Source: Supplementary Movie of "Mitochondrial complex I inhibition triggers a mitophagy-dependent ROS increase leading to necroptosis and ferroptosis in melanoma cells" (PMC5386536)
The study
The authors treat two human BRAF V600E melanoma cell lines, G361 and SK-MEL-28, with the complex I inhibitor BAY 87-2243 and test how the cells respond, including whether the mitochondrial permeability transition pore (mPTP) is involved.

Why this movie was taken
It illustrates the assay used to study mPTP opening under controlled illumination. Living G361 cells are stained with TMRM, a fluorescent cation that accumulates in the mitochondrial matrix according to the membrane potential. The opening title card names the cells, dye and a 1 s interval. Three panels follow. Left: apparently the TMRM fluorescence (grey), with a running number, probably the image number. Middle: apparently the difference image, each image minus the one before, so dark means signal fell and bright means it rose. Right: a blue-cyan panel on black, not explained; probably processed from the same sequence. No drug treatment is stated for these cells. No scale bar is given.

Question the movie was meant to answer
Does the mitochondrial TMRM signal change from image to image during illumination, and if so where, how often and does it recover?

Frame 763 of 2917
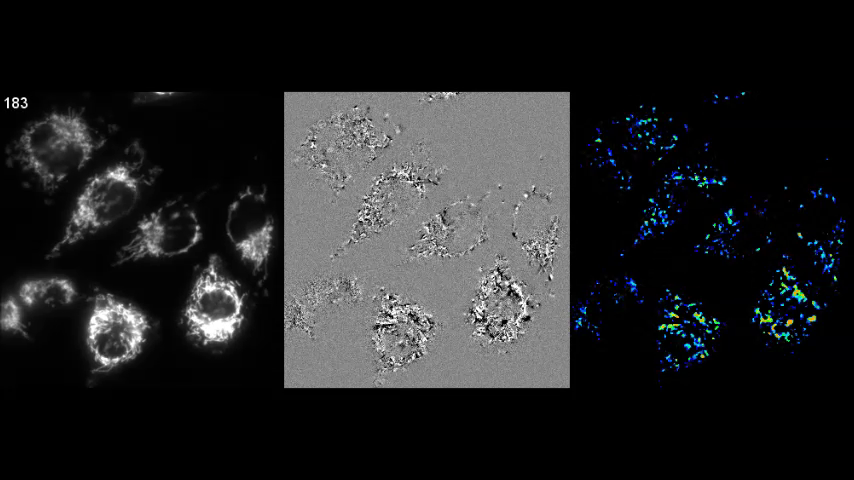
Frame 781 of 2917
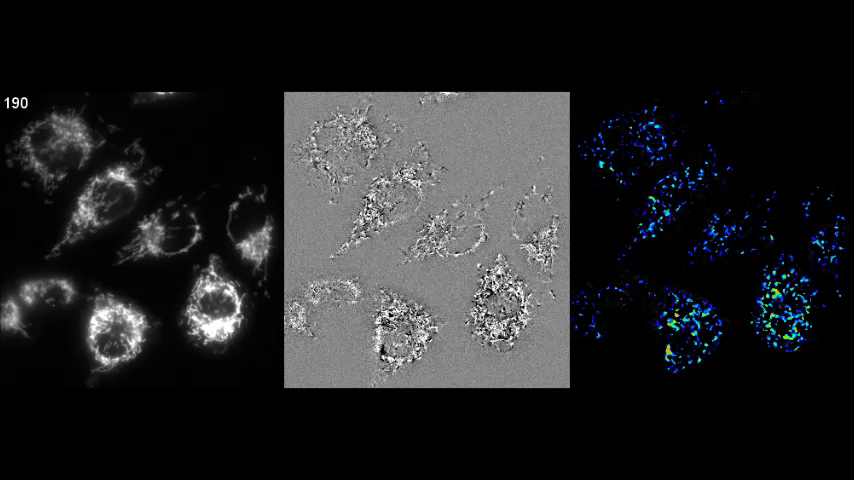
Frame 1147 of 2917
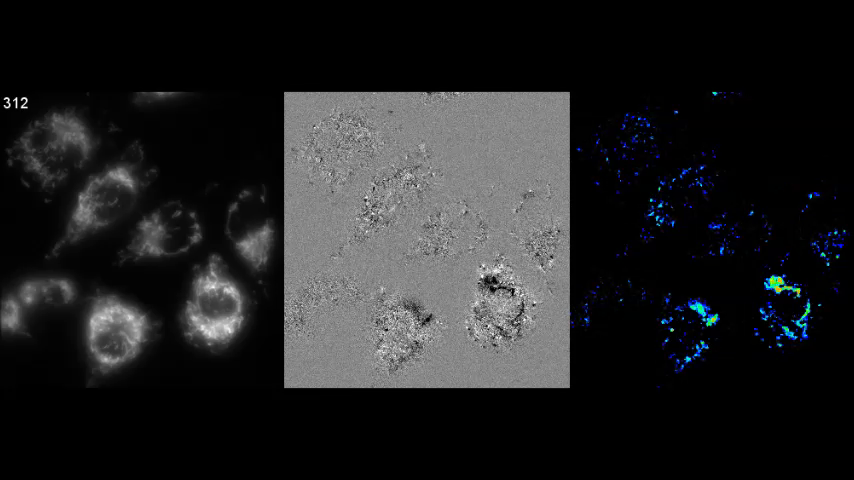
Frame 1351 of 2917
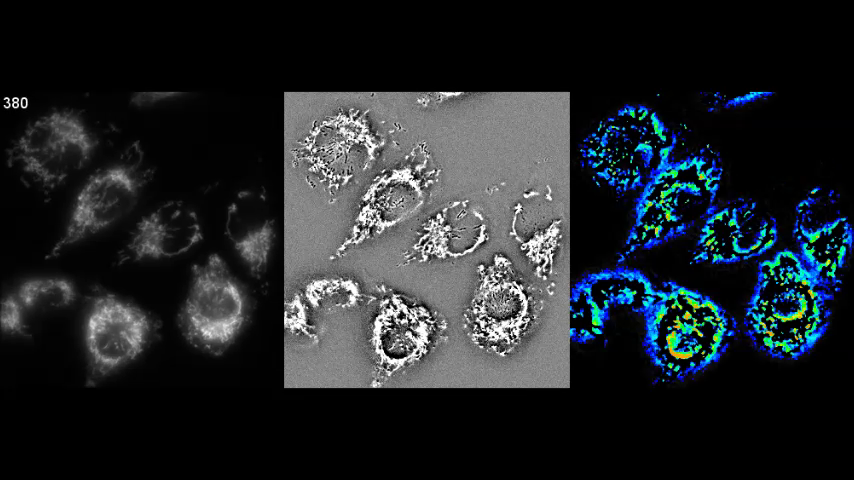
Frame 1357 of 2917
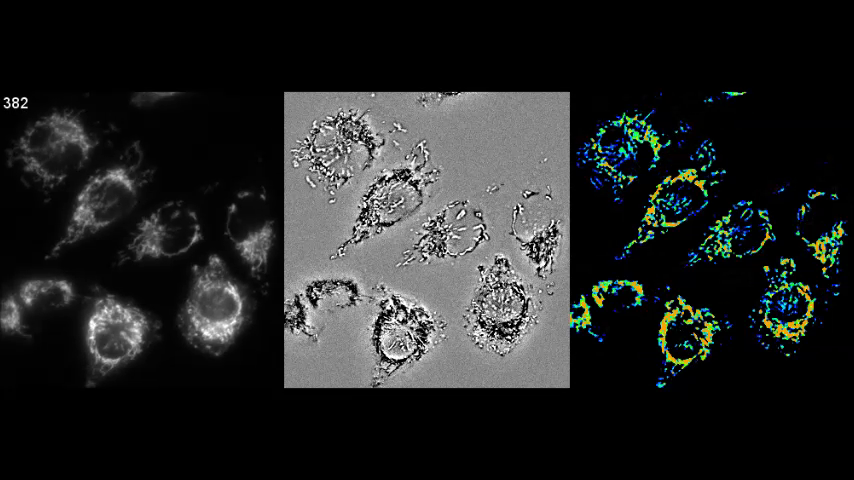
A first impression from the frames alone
Depolarisation may travel around the perinuclear mitochondrial ring over several seconds. Seen: dye loss at image 312 sits in the group above the nucleus, with a tail along the ring. By 320 the strongest loss is an arc further round the same ring, on the upper and far side. The far side had also lost TMRM at 306, and nuclear and cytosolic TMRM had risen. Established: in other cells, oxidants released by one mitochondrion can trigger its neighbours. Inference: the shifting site could be a slow relay, probably oxidant or calcium based, rather than one continuous matrix discharging at once. The order is not simple, because the far side fired before 312, and focus is soft here, so independent events remain possible.

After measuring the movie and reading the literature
Mitochondria beside a nucleus discharge repeatedly, not sequentially
In one melanoma cell, mitochondria hugging one side of the nucleus lost dye again and again at much the same place, and no slow wave travelling around the nucleus could be detected.

Two limits come first. Whether oxidants, calcium or pore opening cause these events cannot be tested in this movie, and spread faster than one second cannot be seen. The evidence is one cell in one movie, with about 60% of its images.

The dye losses the first reader saw are real. Mitochondria along the right side of the nucleus lose TMRM in the interval labelled 307, and signal rises in nucleus (69 to 75) and cytosol. The arc mask changes by -108 there, while eight masks in two other cells change by -6 to +3. Drift is at most 0.14 px. The field does soften from about 305 to 313, so slow fading is unreliable.

The relay is not supported. The reader compared 306, 312 and 320. Between and after them the right arc also darkens at 315, 317, 327 and 347. The arc mask lost signal in 17 of 226 images, against 0-1 in six rotated masks and 8 in the overlapping one. At 307, all the bins along the right side fall most steeply in the same one-second step. No direction was found over images 80-450 (p=0.27) or 303-330 (p=0.78), and no sloped path in 309-330 (p=0.15). The path test found 39 of 40 inserted relays, though in a quieter stretch.

Several measurements limit my own reading. Only the 307 event covered the whole arc; the others listed covered 29-65%. From 315 to 320 the arc keeps falling (0.90 to 0.86), so these may be steps of one loss. Event centres there move from 23 to 53 degrees, then return to 20 at 327. Correlation with neighbouring angles at 1-3 s is slightly raised (p=0.001), which fits persistence, blur or local facilitation. Partial refilling is seen at 310-315 and 330-347. I therefore put recurrent flickering at fixed sites at about 75%.

The paper presents this movie as reversible photoinduced depolarisation; Fig. 2 counts events and Fig. S2 marks refocusing. Figs 4 and 8 do not show this experiment. The nearest paper, on myotubes, already reports repeated events in one domain, hotspots and probable electrical coupling; flicker covariance already separates discrete mitochondria. What remains is a perinuclear example with varying extent, a small addition to a known behaviour.

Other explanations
1. Slow oxidant or calcium relay around the ring (about 5%). For: different sites at 312 and 320; centres drift 23->29->53 deg over 315-320; excess correlation with neighbouring angles at 1-3 s (p=0.001), which persistence and blur may also give. Against: right arc darkens before, between and after; no direction (p=0.27, 0.78); no sloped path (p=0.15).
2. Local facilitation between neighbouring sites without a front (about 15-20%, may coexist). For: clustering 307-327; pieces above the nucleus and on the right darken together at 312, 317 and 327 (3 images). Against: a higher flicker rate explains it equally; no sensor.
3. One prolonged stepwise loss after 307 rather than independent flickers (about 15-20%, may coexist). For: no recovery 315-320. Against: partial recovery before and after; earlier losses at the same mask.
4. Spread faster than 1 s: untestable at this interval.
5. Focus or tilt (under 5% for the dark arcs; likely contributor to slow fading). For: field blur 305-313. Against: arc mask -108 at 307, while 8 masks in 2 other cells gave -6.1 to 2.6.
6. A 40 s march right, top, left (308, 318-336, 343-350): few sectors, opposite to the reader's direction, overlapping defocus; not accepted, not excluded.

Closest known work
Nearest: PMC4244163 (opened passages): same method, overlapping authors, mouse myotubes; fast simultaneous loss in multi-pixel flickering domains, multiple events in one domain, hotspots, electrical coupling proposed. What is left: a perinuclear arc in one G361 cell, with events of varying extent.
PMC4655370 (opened passages): TMRE flicker covariance resolves electrically discrete mitochondria in apparent networks; other cells.
PMC3981180 (opened passages): depolarisation/pH flashes spread between contiguous mitochondria; matrix pH probe.
PMC3587568 (opened passages): cytosolic TMRM waves in neurons at 0.7 um/s with micromolar dye; no such wave detected here.
PMC2813265 (search abstract only): model of ROS-induced ROS release in heart cells; the mechanism invoked, untested here.

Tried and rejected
An unregistered narrow-ring kymograph gave anti-correlated neighbouring arcs (r=-0.34 at zero lag), cause not established; replaced by a registered, wider ring. A 4-MAD cutoff on ring means found only image 308 for the right arc, missing visible losses such as 315; an arc mask with rotated controls was used instead. The whole-arc block claim was tested and narrowed to one event. A 40 s right-top-left order was not accepted. One script failed and was rerun. Two further searches gave nothing closer. Not possible here: faster imaging, ROS or calcium sensor, antioxidant, potential-insensitive co-stain, skipped images.

